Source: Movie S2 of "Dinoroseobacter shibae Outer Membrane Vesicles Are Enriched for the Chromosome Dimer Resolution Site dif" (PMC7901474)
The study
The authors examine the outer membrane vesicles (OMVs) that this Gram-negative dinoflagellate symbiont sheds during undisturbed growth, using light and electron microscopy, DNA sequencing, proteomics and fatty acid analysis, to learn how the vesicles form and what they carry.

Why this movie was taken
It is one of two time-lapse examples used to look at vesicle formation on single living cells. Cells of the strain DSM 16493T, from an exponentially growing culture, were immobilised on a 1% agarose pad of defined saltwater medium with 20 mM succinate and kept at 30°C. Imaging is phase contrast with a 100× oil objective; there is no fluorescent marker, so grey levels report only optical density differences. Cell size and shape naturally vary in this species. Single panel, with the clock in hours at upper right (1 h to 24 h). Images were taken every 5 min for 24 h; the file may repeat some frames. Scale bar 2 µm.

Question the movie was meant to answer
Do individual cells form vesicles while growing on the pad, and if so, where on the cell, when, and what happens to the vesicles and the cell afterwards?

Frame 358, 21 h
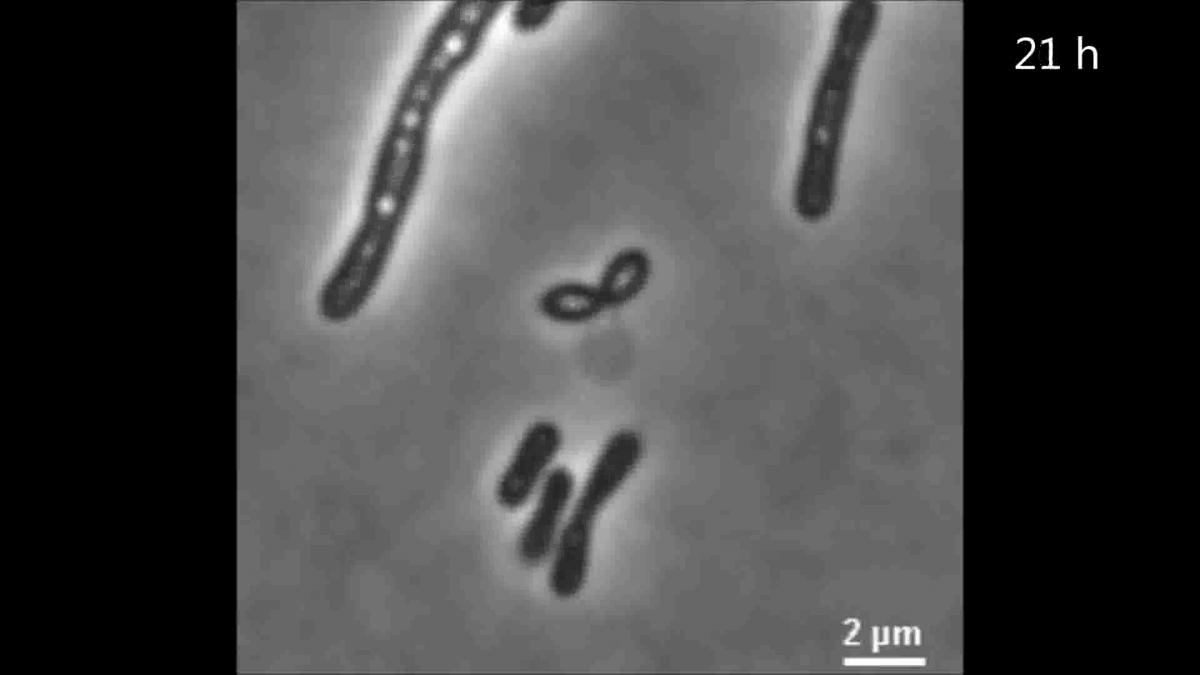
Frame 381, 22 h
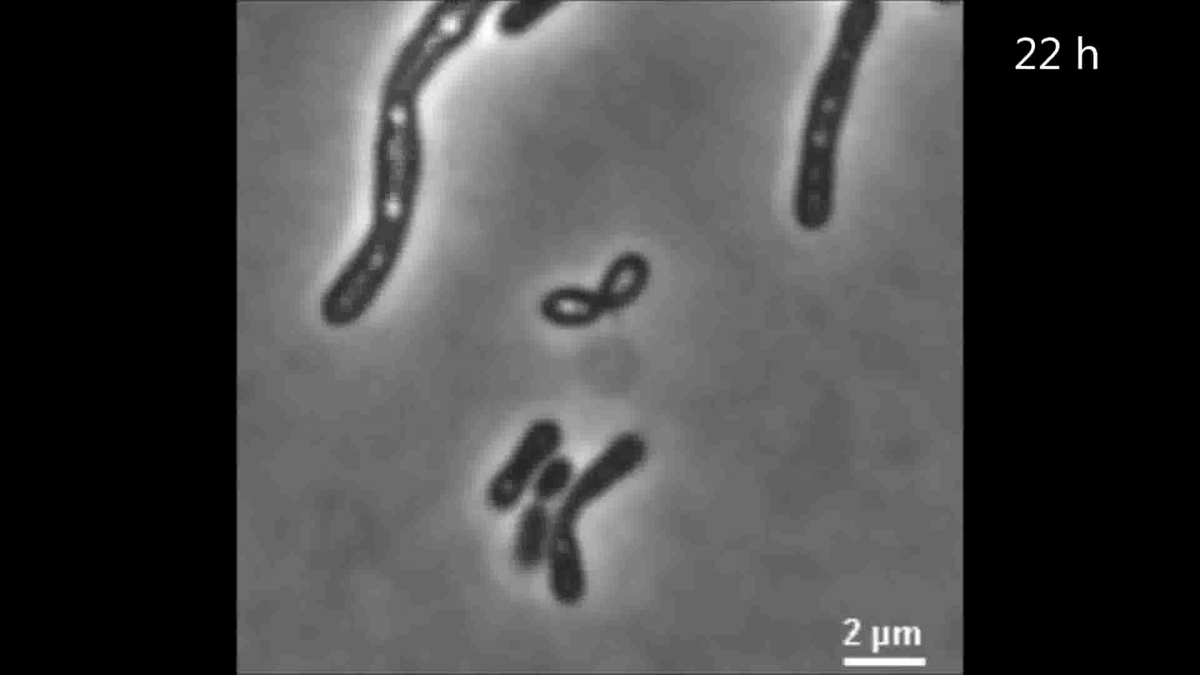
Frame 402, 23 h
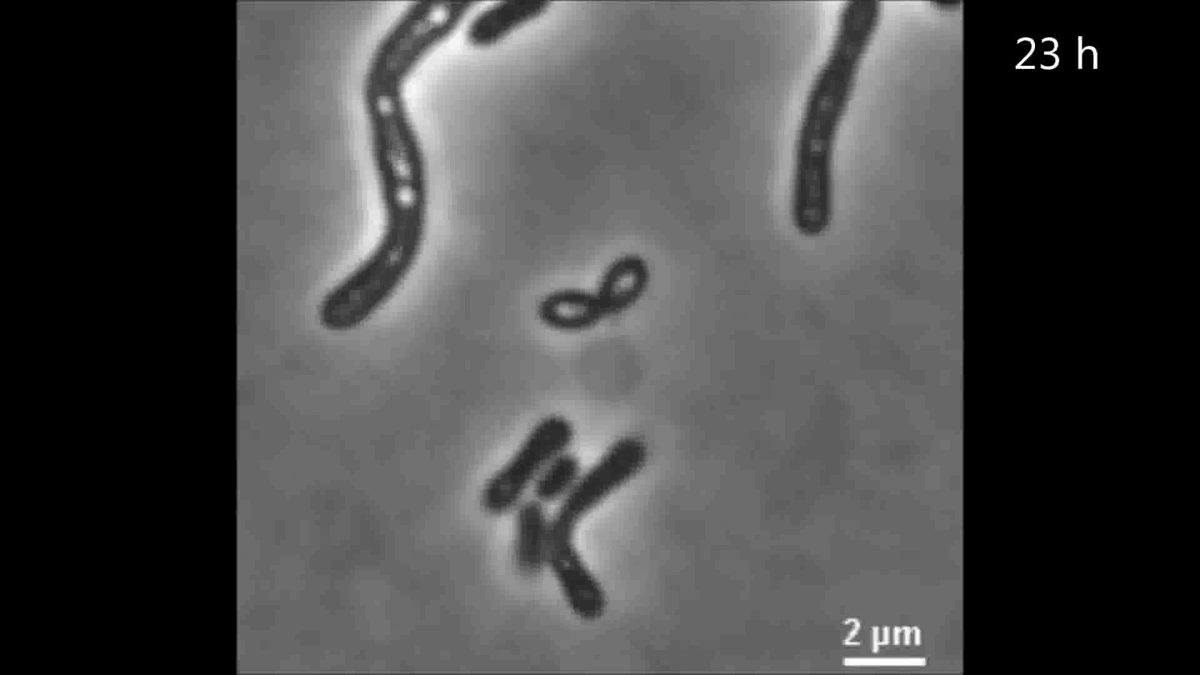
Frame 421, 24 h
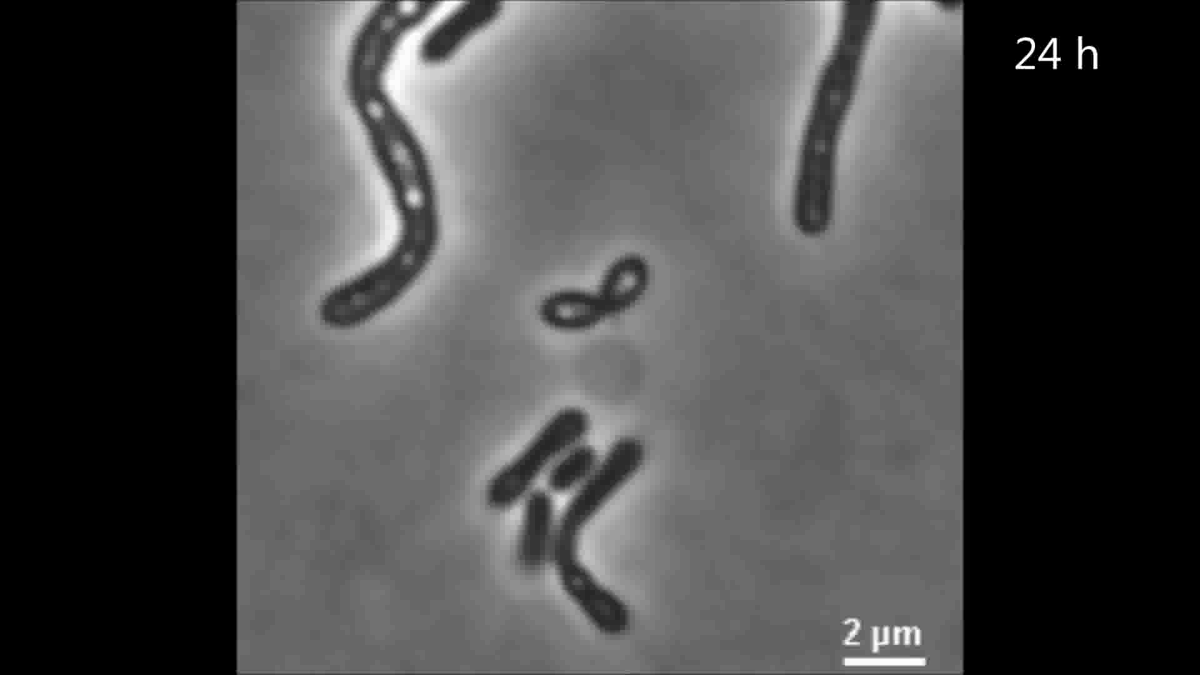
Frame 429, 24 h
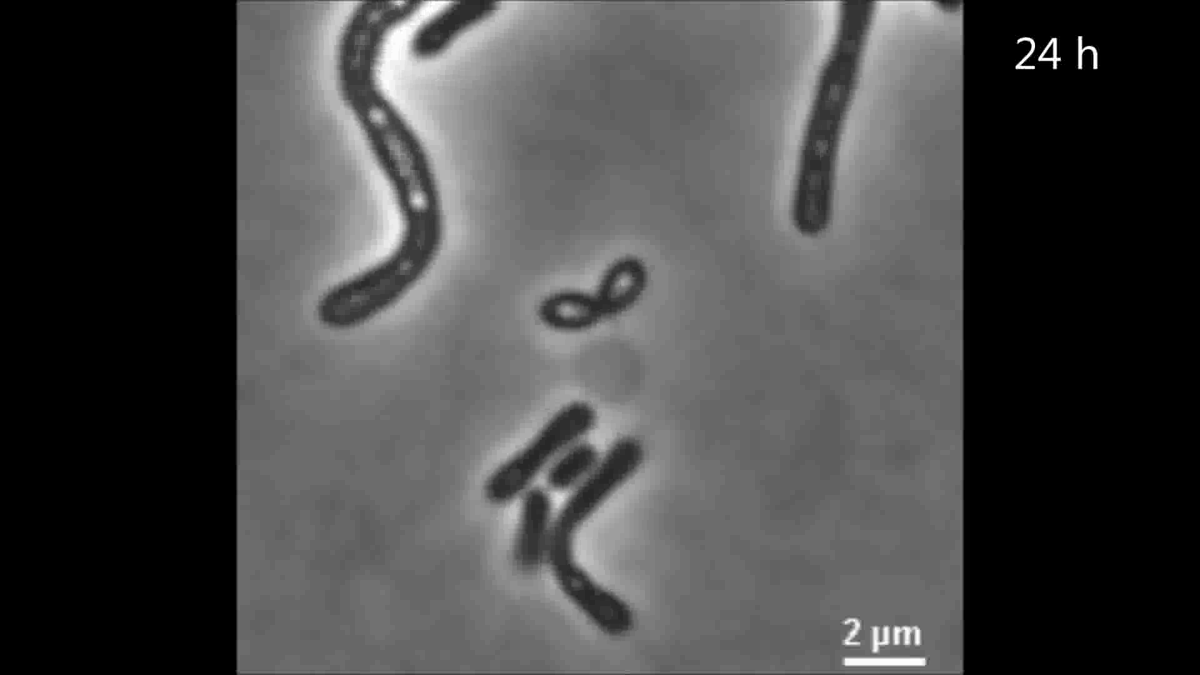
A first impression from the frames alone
Late elongation may concentrate in the inclusion-poor tip segment, not along the whole filament. Seen, by rough estimate from the contact-sheet close-ups: two bright inclusions keep an almost constant spacing of about 2.1-2.3 µm from 21 to 24 h. Over the same time the contour distance from the lower inclusion to the tip grows from roughly 2.8 to more than 3.5 µm, and the tip segment becomes uniformly dark. Between 18 and 20 h the two inclusions did move apart, from about 1.6 to 2.1 µm. Inference: insertion may shift toward a polar or subpolar zone, pushing the filament back from a held tip and helping it buckle. Established: some Alphaproteobacteria grow from the pole. The inclusions are cytoplasmic and may move, so they are imperfect markers.

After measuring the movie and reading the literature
No clear tip growth in one filament
In one growing bacterial filament, two bright grains stop moving apart while the end segment lengthens, but bumps in the cell's outline spread almost evenly over the same hours, so the grains are poor evidence for a growth zone at the tip.

The decisive test, labelling new wall along the filament, cannot be run on this phase-contrast movie. What follows uses shape marks, in one filament.

The first reader saw two inclusions keep their spacing while the end segment grew. That is there. A-B rises from 1.89 µm at 17.5 h to about 2.4 µm at 21 h and stays near 2.4-2.6 µm, while tip-A grows from 3.22 to 4.36 µm between frames 358 and 424. The segment does not become uniformly dark: a small inclusion remains. B-C also lengthens, at 0.066/h.

Inclusions are cargo, so I followed the outline. A bulge between A and B stays at 0.529-0.552 of the tip-C distance at 11 of 11 sampled times. Fitting whole width profiles gives tip-side and interior stretches of 1.26 and 1.22 for frames 358-424, where inclusions imply about 1.36 and 1.08. With realistic noise added, the fit tells the three growth patterns apart: expected excess on the tip side is about 0 for uniform, 0.31 (sd 0.12) for the inclusion-derived pattern and 0.69 for tip-only growth; five late pairs give -0.04 to 0.08. Uniform stretch fits better than tip-only in 7 of 7 pairs and better than the inclusion-derived pattern in 6 of 7, these pairs overlapping. A also drifts back and forth against the bulge, between 0.89 and 1.33 µm.

Several measurements go the other way. Pair 358-424 slightly prefers the inclusion-derived pattern. The first narrow zone moved x1.37, and A-bulge did not grow over 358-424. Earlier intervals were uneven in other directions. A mild tip bias or patchy growth therefore remains possible, and I put even growth at about 65%.

The second filament does not repeat the lead: its tip segment stalls (0.004/h) while its neighbour grows at 0.052/h. That also means even growth is not established beyond the one filament. Movie S1 is not testable.

Buckling was not explained by experiment; a held end with ordinary lengthening suffices in E. coli (PMC6274349). The nearest growth-zone work, in Rhodobacter, found midcell elongation (PMC12130487). The source passages and figures examined do not treat this filament.

Conclusion: the plateau is real, dominance of the tip is not supported, and interest is low.

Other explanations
1. Mild tip-side bias on top of spread-out growth, about 20%. For: narrow zone x1.37, pair 358-424, tip side slightly above interior in 3 of 5 late pairs in a check (4 of 5 on the finer grid of). Against: excess of only -0.04 to 0.08, within the noise sd of 0.10.

2. Several local zones or patchy growth, such as at future septa, about 10%. For: segment rates change with time and the filament has constrictions. Against: nothing decisive; below resolution here.

3. Tip growth dominates after 21 h, as the lead infers, about 5%. For: A-B stalls while tip-A grows. Against: tip-only misfits in 7 of 7 frame pairs; B-C still grows; 0 of 1 other filament shows it.

4. Contour or bending artefact explains the plateau, small. Smoothing changes positions by at most 0.06 µm.

Buckling: a nearly held tip (330,317 to 321,314 px, frames 358-429) plus lengthening anywhere would suffice. The cause was not tested.

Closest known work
Nearest opened: PMC12130487 (passages). Fluorescent D-amino acids show unidirectional midcell elongation in Rhodobacter capsulatus, and it cites bidirectional midcell elongation in R. sphaeroides. Same order; it labels the wall in normal cells, whereas here only grey-level marks in one D. shibae filament are followed. What is left as new is only a coarse strain estimate for one filament, with no new mechanism.

PMC4046655 (passages): D. shibae divides by binary fission or budding from one or both poles. Same species, no growth map in the passages read.
PMC6381277 (passages): R. sphaeroides wall synthesis along sidewalls, then at the division plane.
PMC10470753 (passages): R. sphaeroides filaments on cenK overexpression.
PMC6274349 (passages): adhered growing E. coli filaments buckle; same mechanics, different species and device.
PMC3636022 (passages): E. coli aggregates diffuse while carried by elongation, so internal marks are imperfect.
PMC3556143 (search result only): PHB granules close to the nucleoid in Ralstonia; inclusion identity here is unknown.

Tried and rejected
Two early centreline masks broke at bright inclusions; fixed with larger closing. Centreline smoothing varied. Background moves in whole-pixel registration steps; contour measures do not depend on them. Movie S1's filament: no rates taken. The first injected controls had little noise, so I repeated them with matched correlated noise and compared fixed models. In the right filament, outline widths were listed on a coarse grid but no landmark or warp was fitted, so its unevenness rests on inclusions alone. The stretch ranges in a check use an ad hoc 15% rise in residual. Two-colour wall labelling cannot be run here.

